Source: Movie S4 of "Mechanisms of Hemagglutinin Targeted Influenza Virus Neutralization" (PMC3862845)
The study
The authors mix fluorescently labelled influenza viruses with labelled human antibodies against the viral surface protein hemagglutinin, add them to living MDCK (canine kidney) cells, and follow single particles to learn how such antibodies act.

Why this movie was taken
It is a control. H3N2 virus (A/Aichi/2/68-X31) was pre-incubated for 1 h with CR6261, a stem antibody specific for group 1 influenza A viruses, used here as a non-binding control. Cells got the mixture for 15 min, then neuraminidase for 5 min to remove virus left outside. Red: virus (lipid dye R18). Green: the colour used for antibody (Alexa Fluor 647) in the companion movies. Blue: nuclei (Hoechst). White or grey: probably microtubules (TubulinTracker, per the methods; this caption does not mention it). Single view, 40X objective, about 41 min after incubation. Movies were taken at 4 frames/s, alternating two channels, for 3-5 min, so fast particles may be slightly misregistered. No clock or scale bar is given.

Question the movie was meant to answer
Which labelled signals, virus or antibody, are seen in these cells, where are they, and how do they move over time?

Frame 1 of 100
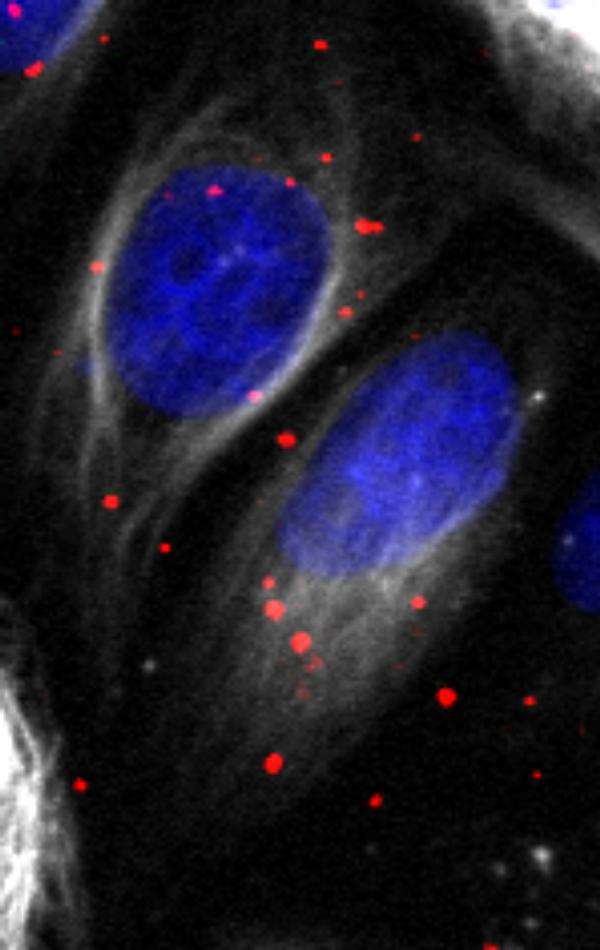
These MDCK cells have been given X31 influenza, and the virus signal is now scattered through them as discrete spots with no antibody signal on any of them. That fits the control: CR6261 grips the hemagglutinin stem of group 1 viruses, and X31 carries a group 2 H3, so the virions should enter uncoated.

From other work, hemagglutinin binds sialic acid on the cell surface, the virion is endocytosed, and dynein carries the endosome along microtubules toward the nucleus. Acidification then refolds hemagglutinin and fuses the viral and endosomal membranes, and the genome goes on to the nucleus. R18 marks viral lipid, not genome, and where it is loaded densely enough to self-quench, it brightens as fusion dilutes it.

About 41 min after incubation, many particles have probably been internalised. In the lower cell, several large spots sit in the microtubule-rich cytoplasm beside one end of the nucleus, where late endosomes often gather. They could be endosomes holding several virions, or compartments where R18 has dequenched. In the upper cell, smaller spots lie along the microtubule bundles flanking the nucleus; those overlapping it probably lie above or below. Spots in dark areas may be in thin cell margins or left on the glass. Later frames can show which ones are transported.

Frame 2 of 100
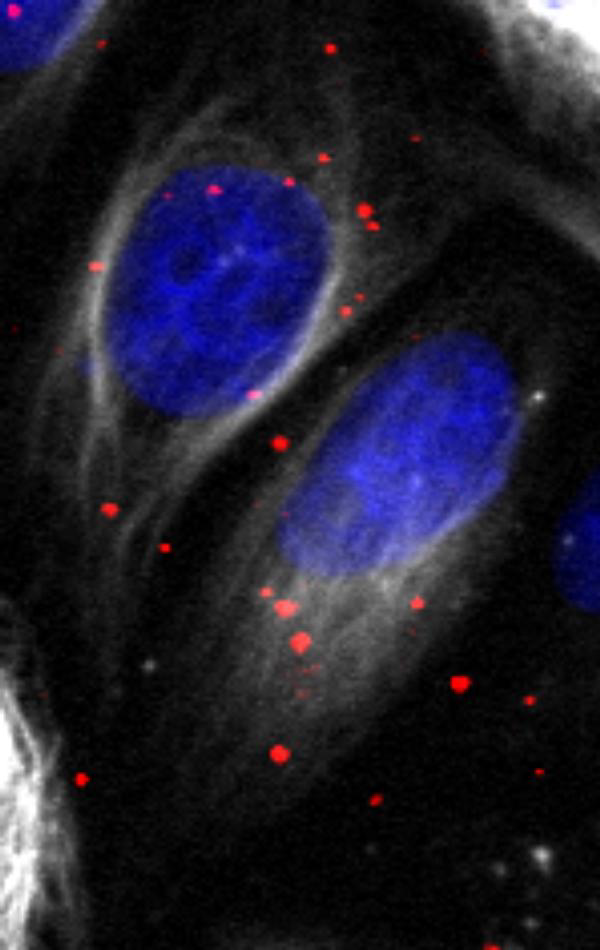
The cells are already moving some of their virus cargo while holding the rest in place. In the lower cell, one large spot beside the nuclear end shifts sideways by about half its width and the outermost one steps inward toward the nucleus, while the large spot between them stays put. Because neighbours move in different directions or not at all, this is particle motion, not drift of the cell. Motors on microtubules probably drive the larger steps, but one interval cannot exclude confined jiggling of endosomes.

The longest step is by a large spot in the dark area beside the lower cell, so that particle is unlikely to be stuck to glass; it probably sits in a thin or faintly stained cell margin. Its path leads away from the perinuclear microtubules, so transport is not purely inward. Right of the upper nucleus, an elongated signal resolves into two spots, probably neighbours moving apart. No antibody signal accompanies any particle.

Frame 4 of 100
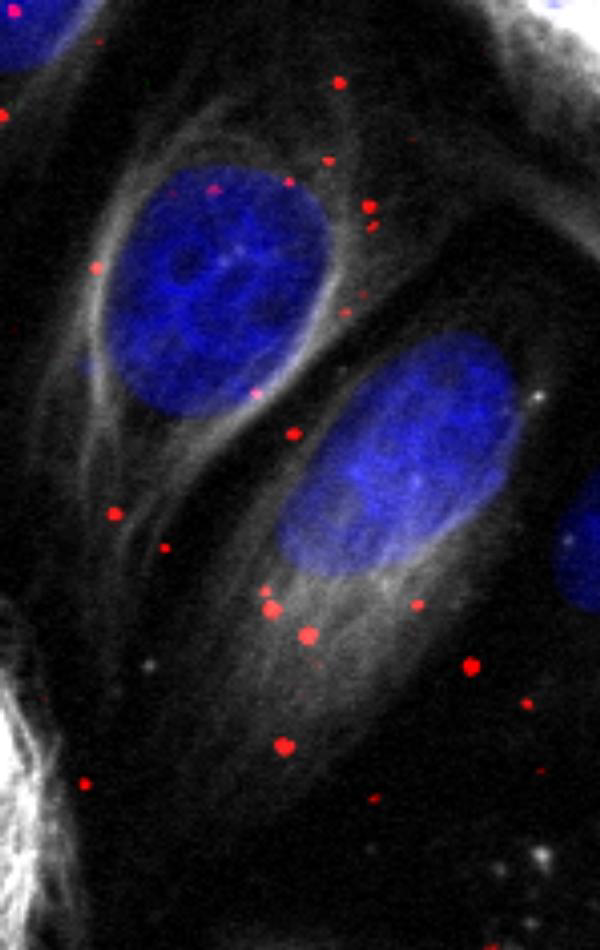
The cells move their virus cargo in short runs separated by pauses, the pattern expected when motors repeatedly engage and release microtubules. The clearest run is beyond the far end of the upper nucleus: a particle covers about two of its own widths toward the nucleus in one interval, then barely advances in the next. It moves roughly in line with a faint microtubule strand, so dynein-driven inward transport is likely. The particle between the two cells does the opposite, holding still and then stepping toward the lower nucleus.

In the perinuclear cluster, the large spot that had stayed put now shifts, while its neighbour moves the other way and comes to lie against a smaller, stationary spot. They may be touching, or only overlapping in projection. The large particle beside this cell keeps travelling, now with a component toward the level of the nucleus, so its path is not simply outward. Several others barely move, perhaps tethered or between runs. All remain without antibody signal.

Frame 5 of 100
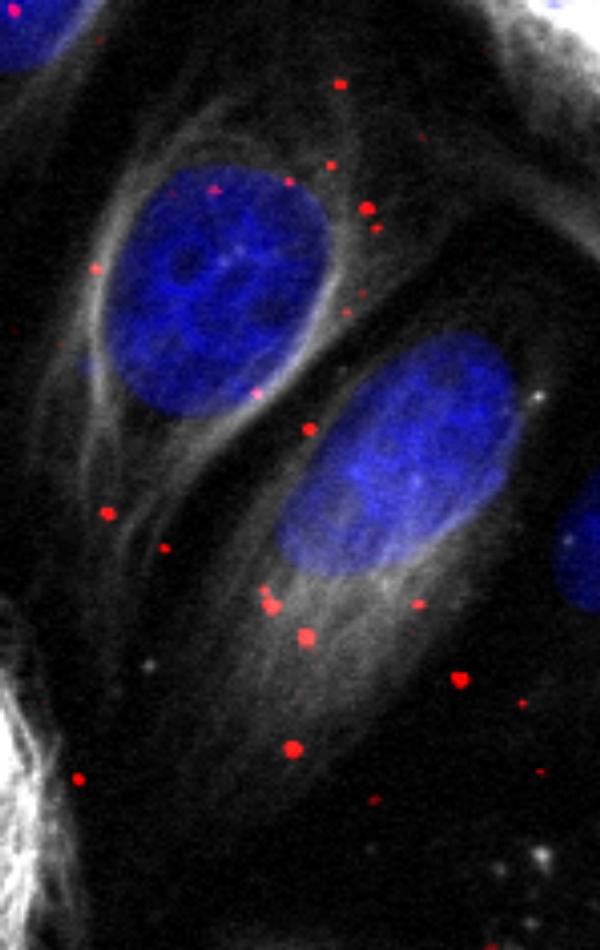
The lower cell is now carrying one virus particle steadily inward. The spot between the two cells takes a second step of about its own width in the same direction and reaches the faint microtubule layer flanking the lower nucleus. Two successive steps on one heading favour motor transport, probably by dynein, over confined jiggling, and suggest this particle is inside the lower cell rather than stuck in the gap between cells.

The large particle beside this cell also moves about its own width but turns back, away from the level of the nucleus. Such turning fits opposing dynein and kinesin pulls or a switch between microtubules, although drift in a thin margin remains possible.

In the perinuclear cluster, the large spot stays against its small neighbour, so the contact persists, without showing that they have fused. The outermost large spot shifts sideways by less than its width, and the earlier runner beyond the upper nucleus remains nearly paused. Still no antibody signal accompanies the virus.

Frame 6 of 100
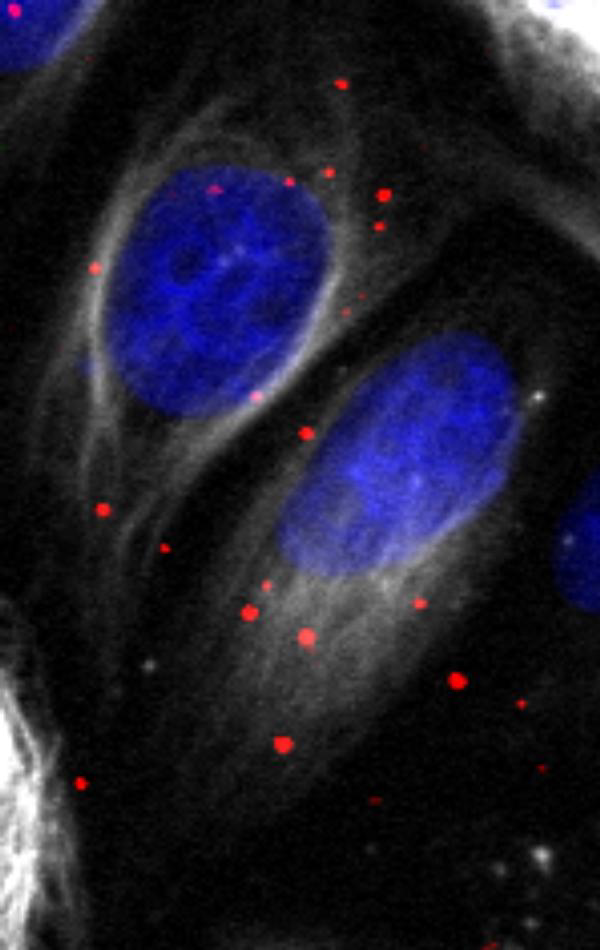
The cells now move two of their virus carriers outward. In the lower cell's perinuclear cluster, the large spot leaves its small neighbour and travels slightly more than its own width away from the nucleus, while the small one barely shifts. They had therefore not merged for good: they were either overlapping in projection or only briefly in contact, and a transient exchange between endosomes cannot be seen here. Beside the upper nucleus, the larger of the paired spots also steps about its own width or more away from the nucleus, and its smaller partner stays nearly still, so the two are independent particles.

Both steps suggest that kinesin, or a microtubule of different orientation, can briefly win over dynein, so cargo near the nucleus is not yet parked. Meanwhile the particle that had been heading into the lower cell slows to a small step along the nuclear flank, and the large one beside that cell nearly stops. The moving virus still carries no visible antibody signal.

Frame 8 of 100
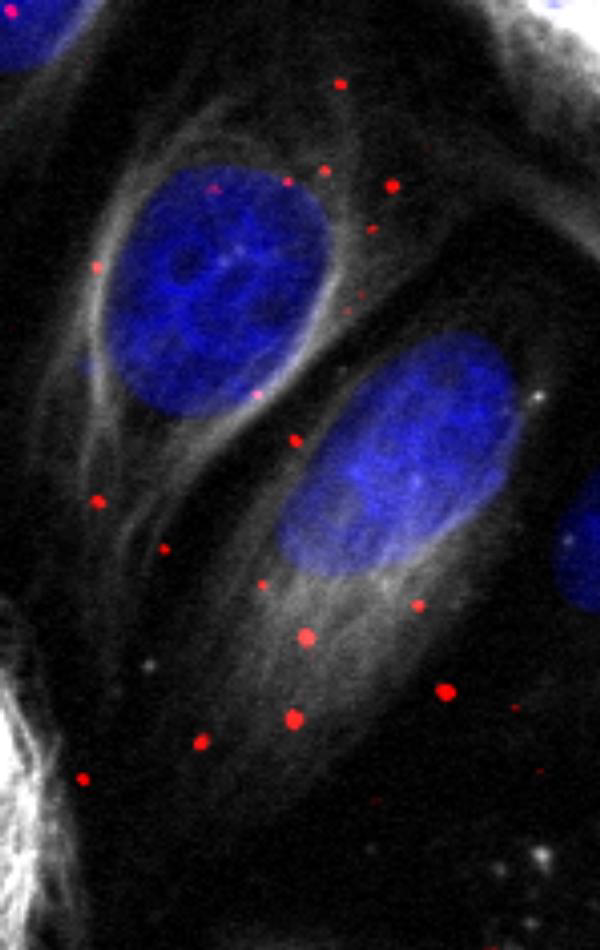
The lower cell now sends one virus carrier on a long run outward. The large spot that had just left its small neighbour first draws out along its heading, then covers most of the distance in a single interval, ending about eight of its own widths away as a compact spot. The brief elongation is probably motion during exposure, although a stretched endosome is possible. The path roughly parallels the faint microtubules, so kinesin probably drives the run. Its length makes confined jiggling very unlikely and turns the earlier outward step into the start of directed transport.

Meanwhile the nearby large spot that had been outermost steps more than its width toward the nucleus, probably with dynein, while the one between them and the nucleus stays put. Such opposite movements show that each carrier is controlled separately. The particle along the nuclear flank backs slightly away. The long-range carrier bears no visible antibody, so what is being moved is uncoated virus or its lipid.

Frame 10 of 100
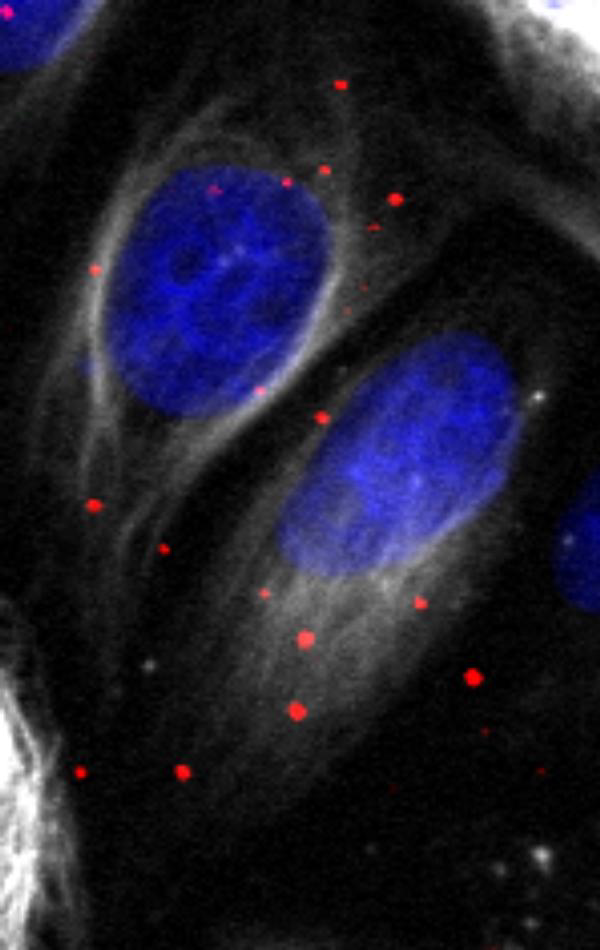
The lower cell ends its long outward carrier run with a reversal. The carrier first goes about three more widths away from the nucleus, again drawn out along its heading, then comes back roughly one width as a compact spot. Regaining a compact shape favours motion during exposure over a lasting stretch of the endosome. The turn suggests that dynein and kinesin share this cargo and control has switched, though a pause with recoil or a change of microtubule is possible.

The carrier on the nuclear flank recovers from its backward slip and advances in two steps, the first larger. It now slides along the nucleus toward the other end rather than closing on it, so it is probably following microtubules that skirt the nucleus. Beside the cell, the large particle barely moves and then jumps more than its width farther out. The inward-moving cluster spot makes one short step and stops, and its inner neighbour stays parked. None of this virus carries visible antibody.

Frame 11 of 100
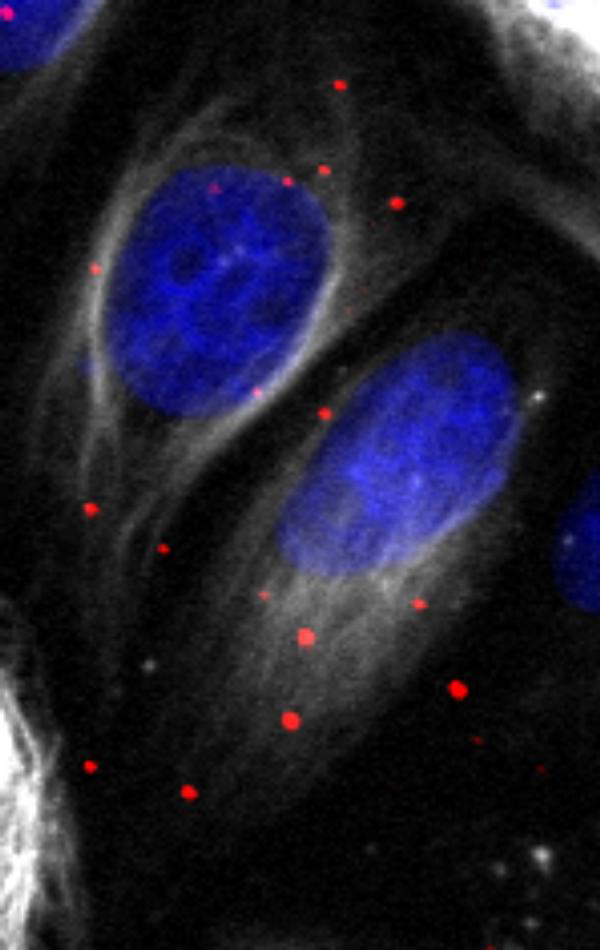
The lower cell resumes outward movement of the long-range carrier, so the last reversal was a brief interruption rather than the start of a return. It steps slightly more than its width but on a new heading: the long run had followed the cell's long axis, and this step swings about 60 degrees off it, with only part of the movement adding distance from the nucleus. Kinesin may have re-engaged, perhaps on a different microtubule, although one step cannot separate that from local wandering.

The carrier that had stopped after moving inward backs outward by about half its width, while the large spot nearer the nucleus stays parked. The large particle beside the cell turns back toward the cell's flank, covering about its width without nearing the nuclear end. A faint spot beyond it shifts in a similar direction by less, so local drift of a thin margin could contribute there, but the nearby parked spots exclude drift of the whole cell.

The nuclear-flank particle keeps creeping along the nucleus. All moving virus remains without visible antibody.

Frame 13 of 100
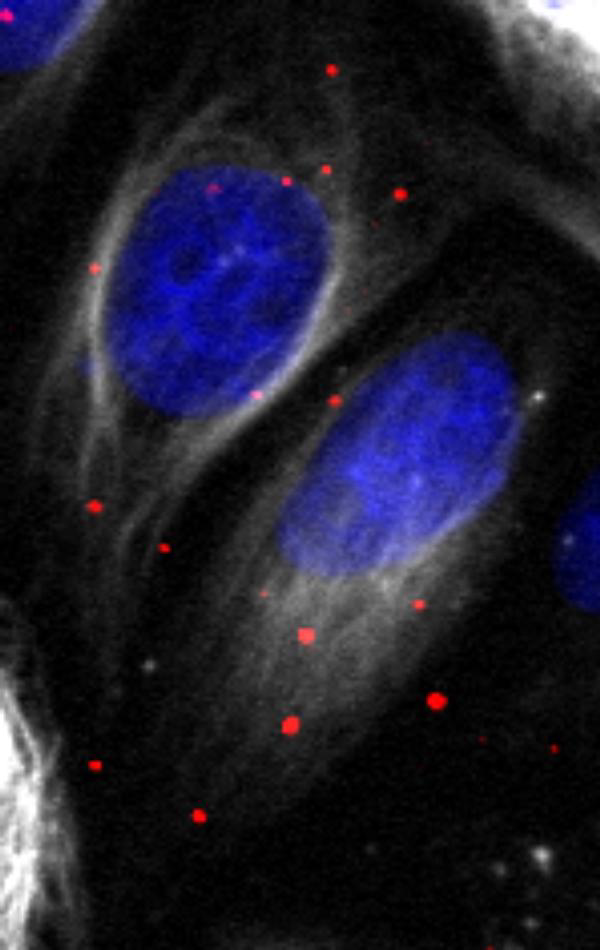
The lower cell is drawing the large virus carrier beside it back toward its flank, and this now looks like transport rather than drift. The carrier makes a small step, then one of nearly its own width on a similar heading, reaching the fringe of the microtubule-rich cytoplasm. The faint spots beyond it do not share this net movement, and the farther one ends up displaced the opposite way, which weakens the earlier idea of local margin drift. Dynein is a reasonable candidate, but the microtubule polarity there cannot be seen.

The long-range carrier steps more than its width farther from the nucleus and then stops, again a run and a pause. The nuclear-flank carrier keeps advancing along the nucleus but slows. Beyond the upper nucleus, a nearly paused particle steps more than its width outward, so reversible transport occurs in that cell too. The innermost large spot stays parked, and the virus still carries no visible antibody.

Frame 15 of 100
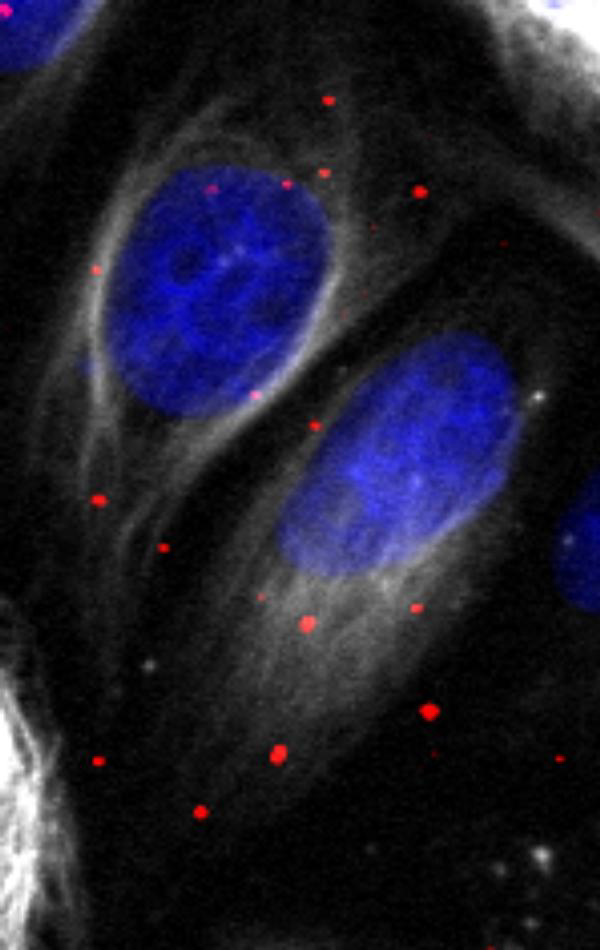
The two cells are hauling several virus carriers in both directions at once. In the upper cell, a particle beyond the far end of the nucleus, probably the one that had just stepped outward, reverses and takes two steps toward the nucleus, each at least its own width. It stays near the faint microtubule strand, so dynein probably regained control. The larger particle at that nucleus's flank meanwhile moves outward.

In the lower cell, the middle large carrier goes outward in two steps of about its own width on one heading, which favours kinesin, while the innermost large one, until now parked, creeps nucleus-ward by about two-thirds of its width. The nuclear-flank carrier reverses: it jumps almost two widths back along the nucleus toward the perinuclear cluster, undoing about half of its advance, then nearly stops. It keeps the same small distance from the nuclear edge, so it probably rides the same set of microtubules in the other direction. The large particle beside the cell slides slightly farther from the nucleus, which leaves its return inward unconfirmed. No antibody accompanies any of this virus.

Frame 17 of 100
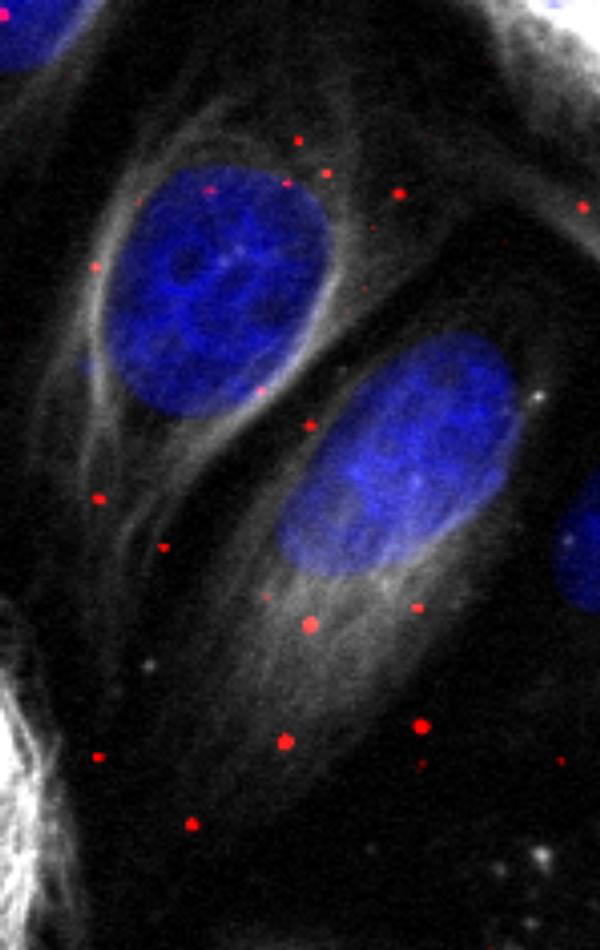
The upper cell is now carrying one virus particle on an accelerating inward run. The particle beyond the far end of the nucleus first steps a little over its width toward the nucleus, then covers about three widths. Coming after two earlier inward steps, this makes dynein transport more convincing. The larger particle flanking that nucleus reverses its outward movement, steps more than its width inward, then stops.

In the lower cell, the middle large carrier also reverses, going more than its width toward the nucleus and then partly back, while the outermost one waits and then steps outward. Such independent switching fits opposing motors on separate carriers. The innermost large carrier is nearly parked.

The large particle beside this cell slides farther out, together with a faint neighbour. That shared movement revives local drift of a thin margin, which I had discounted, although parallel transport is possible. The virus still carries no visible antibody.

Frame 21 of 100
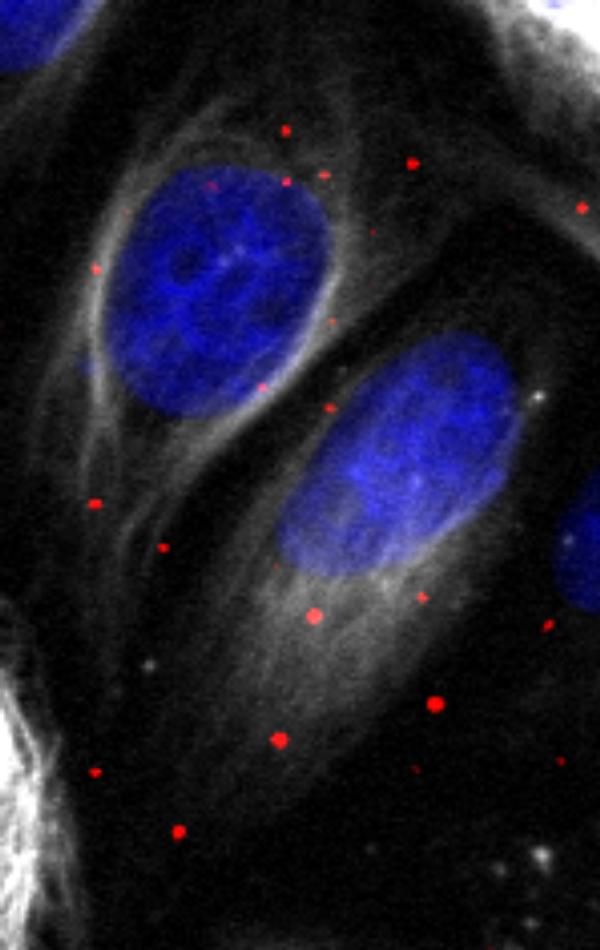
The lower cell is sorting its virus carriers in opposite directions. The outermost large carrier takes three short outward steps on one heading, slightly more than its width in all, probably with kinesin. The innermost large one stays parked, then steps about two-thirds of its width toward the nucleus, and a small faint spot nearby advances in bursts to the nuclear edge. Dynein is likely for both. The middle large carrier only jiggles. The nuclear-flank carrier again runs along the nucleus and then nearly pauses.

The large particle beside this cell waits, then jumps more than its width toward the level of the nucleus, while its faint neighbour slips the other way. This weakens the shared margin drift I revived earlier.

In the upper cell, the inward runner makes one more step and then reverses, ending farther out than before; the larger flanking particle also goes outward, slowing. A spot appears beyond the lower nucleus, perhaps entering focus. No virus shows antibody.

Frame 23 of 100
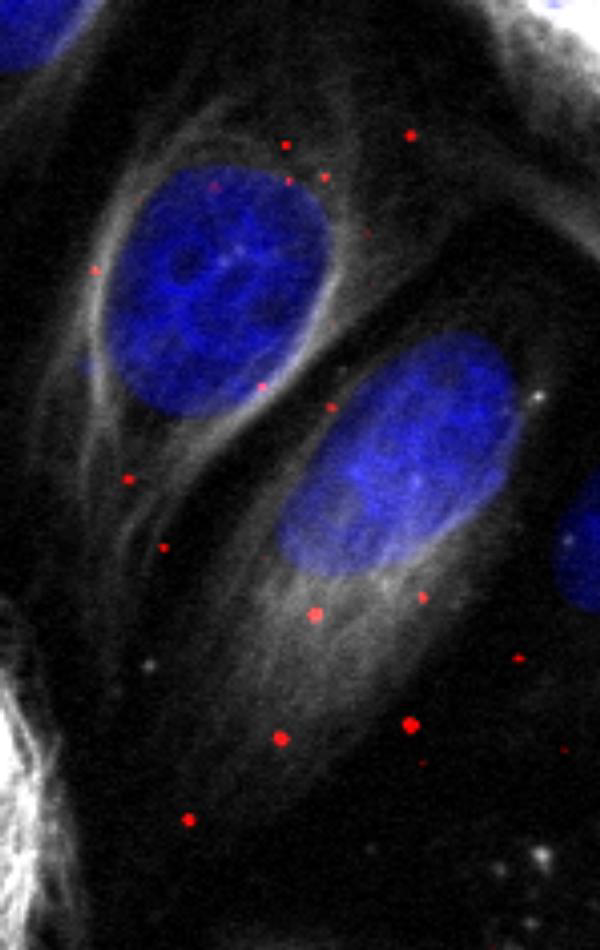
The cells pull several virus carriers inward at once, with reversals. In the upper cell, a particle in the trailing microtubule bundles takes two growing steps, about three widths in all, across the gap between bundles and straight toward the nucleus. Dynein is the likely motor, but no single filament is resolved. Beyond that nucleus's opposite end, a particle makes one inward step, then pauses.

In the lower cell, the outermost large carrier turns back, moving inward about its own width in two even steps, so its outward run has ended. The innermost and nuclear-flank carriers stay nearly parked.

The large particle beside this cell reverses again, sliding about two widths along the flank, away from nuclear level. The recently appeared spot runs nearly four widths on a similar heading, then stops. Their different timing, and faint neighbours moving oppositely, favour transport over shared drift.

A spot beyond the lower cell vanishes in one interval, probably leaving focus; loss alone is not evidence of fusion. No virus shows antibody.

